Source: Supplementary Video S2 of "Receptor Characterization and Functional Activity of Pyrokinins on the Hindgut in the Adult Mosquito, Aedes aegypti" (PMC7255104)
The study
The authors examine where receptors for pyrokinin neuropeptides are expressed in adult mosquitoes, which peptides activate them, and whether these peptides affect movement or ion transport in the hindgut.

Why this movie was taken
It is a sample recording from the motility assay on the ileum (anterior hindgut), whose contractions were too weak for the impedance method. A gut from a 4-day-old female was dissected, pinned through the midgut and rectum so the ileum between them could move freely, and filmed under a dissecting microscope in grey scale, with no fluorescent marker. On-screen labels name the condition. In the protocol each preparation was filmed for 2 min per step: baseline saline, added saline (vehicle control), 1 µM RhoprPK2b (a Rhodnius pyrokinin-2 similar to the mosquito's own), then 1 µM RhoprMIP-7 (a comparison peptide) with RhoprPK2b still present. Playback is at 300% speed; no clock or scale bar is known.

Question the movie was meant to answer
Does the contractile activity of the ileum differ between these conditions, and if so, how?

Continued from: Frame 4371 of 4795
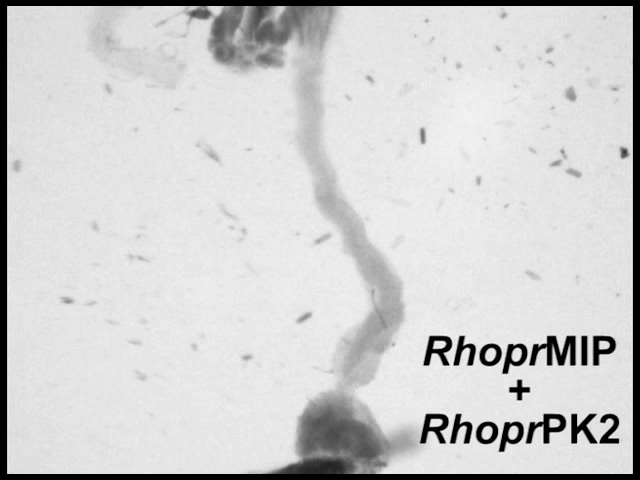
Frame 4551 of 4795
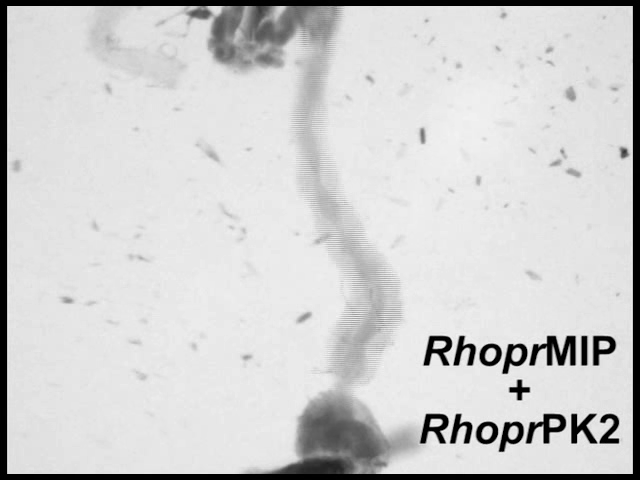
The ileum, with both peptides in its bath, ends its long quiet with a fast movement along its whole free length. Through frame 4545 the posterior bend and folded core barely move, and the strand only curves slightly. The quiet begun near 4001 reaches about 54 seconds on the eight-minute estimate, broken only by slight shimmer before 4073.

At 4551 two gut positions are interlaced in one frame while nearby particles stay sharp, so the gut itself is moving quickly. One position resembles the resting posture; the other lies toward the inner side of the bend, with a faint bowed line that is probably the strand. This is probably the onset of longitudinal shortening, although the midgut could be tugging the tube.

Rapid movement argues against complete MIP inhibition. The muscle is, however, contracting less often than before any peptide: this pause is nearly three times the longest in vehicle saline and nearly twice the one under RhoprPK2b. Time in the dish and repeated bath changes could contribute, and the contraction's strength isn't yet visible.

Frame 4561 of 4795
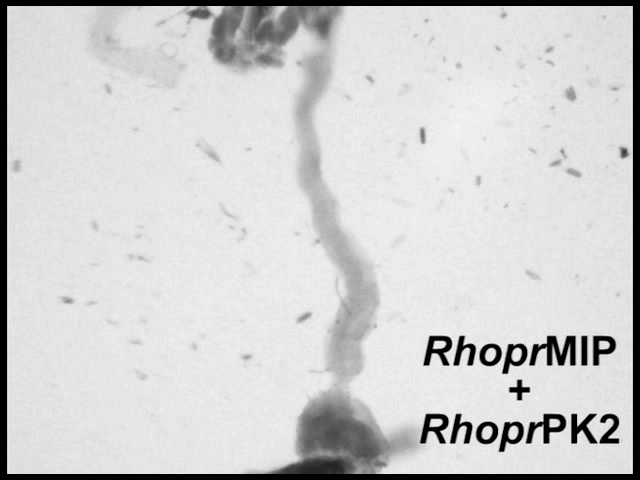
The ileum makes a rapid, moderate posterior contraction and holds it briefly, with both peptides still present, while activity also starts at its anterior end. By frame 4558, about 0.7 seconds on the eight-minute estimate, the bend has moved inward and the strand bows off its inner side. The folded core and pale margins have given way to a broad, more uniform wall with a crease above the rectum. Little changes by 4561. This supports onset of contraction at 4551, rather than a release.

Longitudinal muscle has probably shortened and thickened the wall, though fluid spreading the folds, or some rotation, could contribute. At the junction the funnel has narrowed and darkened, and the ileum just below it is bowing sideways, whereas in the dense contractions at 2593 and 3385 the anterior tube was pulled straight and pale. Pyloric darkening and anterior bending opened both waves under RhoprPK2b, so this is probably the start of another such wave rather than a weakened response, although slack from midgut relaxation cannot be ruled out. The movement may not have peaked.

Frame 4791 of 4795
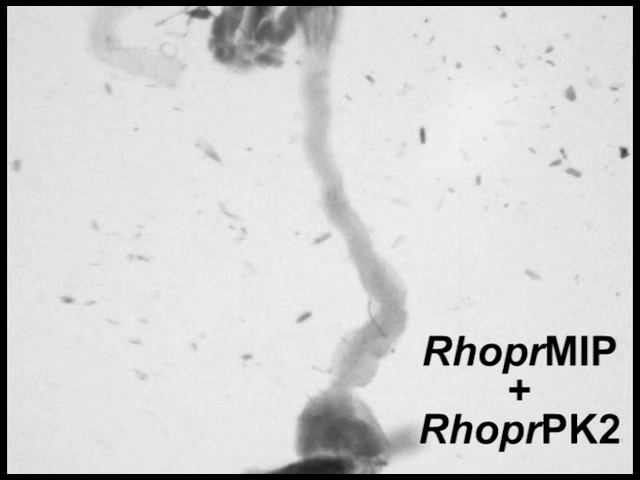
Even with both peptides present, the ileum sends a full, strong contraction from the junction to the rectum. By frame 4577 the anterior ileum is sharply bent just below the junction. A pale waist with denser tissue behind it then runs rectum-ward: it reaches the mid-ileum by 4601, where the wall folds into a knot that lingers for about three seconds on the eight-minute estimate while the segment behind stays long. By 4641 the knot has moved on and the segment behind has shortened, and by 4657–4676 dense tissue folds over just above the rectum and the anterior tube is straight, with the funnel drawn down.

The front crosses about two-thirds of the free ileum in roughly eight seconds, with a halt in the middle like the wave near 3441–3513. Circular muscle probably narrows the waist as longitudinal muscle is recruited behind it. The steps are continuous, so this is a posteriorly directed, propulsive-type wave, although transport of contents is not seen.

By 4714 the wall has relaxed, and it barely changes afterwards. The moderate shortening at 4561 was therefore an early phase. MIP-7 with RhoprPK2b has not abolished contraction strength or coordination; what differs is the length of the pauses, which one gut cannot attribute to the peptides alone.

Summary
The ileum moves urine and gut residue to the rectum using visceral muscle that contracts without the brain. Times assume the movie spans eight minutes, with two minutes per condition, which the label changes at each quarter support.

In baseline saline the ileum contracts about every 10 seconds from 10 to 107 s, with short, local contractions whose site changes, while its resting posture slowly straightens. In vehicle saline (120–240 s) it stays as active: dense bunching against the rectum recurs every 14–18 s between 132 and 219 s, other movements fall between, and one wave (187–192 s) runs from the junction to the mid-ileum. A 19 s quiet ends this recording.

With RhoprPK2b, strong posterior contractions come at 259 s and 338 s, and waves at 291–299 s and 342–351 s, separated by a pause of about 28 s and then a weak twitch. With RhoprMIP-7 added, a bout at 377–400 s is followed by about 54 s with only slight movement, then a full wave at 455–468 s.

Posterior longitudinal muscle probably drives the bunching, which draws the anterior tube straight. At the end the wall is relaxed.

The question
In this gut, contractions become less frequent with the peptides, but not weaker. Counting separate contractions by eye gives about a dozen in each saline step and about seven in each peptide step. The longest still spell grows from about 12 s (baseline) and 19 s (vehicle) to about 28 s (RhoprPK2b) and 48–54 s (both). The share of time spent moving falls only slightly (about 30, 29, 26 and 26%), because the remaining contractions are longer holds or waves. Bunching against the rectum is at least as dense under RhoprPK2b as in vehicle saline, and strong under both peptides.

This agrees in direction with the authors' caption, which reports reduced activity with both treatments. In their companion recording the same motion measure falls modestly with RhoprPK2b (about 0.70 to 0.59 of the time) and becomes nearly continuous with serotonin, so the method can detect a large change. In Rhodnius hindgut, MIP-7 lowers frequency and amplitude without abolishing contraction at 1 µM (PMC3390896); an amplitude loss is not evident here. One gut treated in a fixed order, with cuts between steps, cannot separate peptide from time and handling, nor show what MIP-7 adds to RhoprPK2b. Blind counts across many guts, with time-matched saline, are needed.

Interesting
*Waves start at the pylorus and run rectum-ward.* Under the peptides, each clear wave begins as the funnel darkens and the ileum bends just below it; a pale waist with dense tissue behind then travels over about two-thirds of the free ileum in 6–8 s (2913–2985, 3425–3513, 4561–4657), usually halting in the middle. The saline wave (1873–1921) runs the same way but stops mid-ileum. Confidence is high for direction, low for transport. Luminal dye and calcium imaging would test it.

*Fewer but longer events.* Short, local contractions thin out under the peptides while held contractions (about 5 s at 2585 and 4–5 s at 3385) and complete waves remain. The peptides may suppress the trigger of local twitches more than the coordinated programme; this is a guess from few events. Recordings of frequency and duration across guts, with receptor blockade or knockdown, would test it.

*Loose rhythm without the brain.* Baseline onsets about 10 s apart suggest a muscle pacemaker, but cut nerve endings or stretch could contribute. Confidence in the spacing is moderate. Tetrodotoxin and controlled stretch could separate these causes.

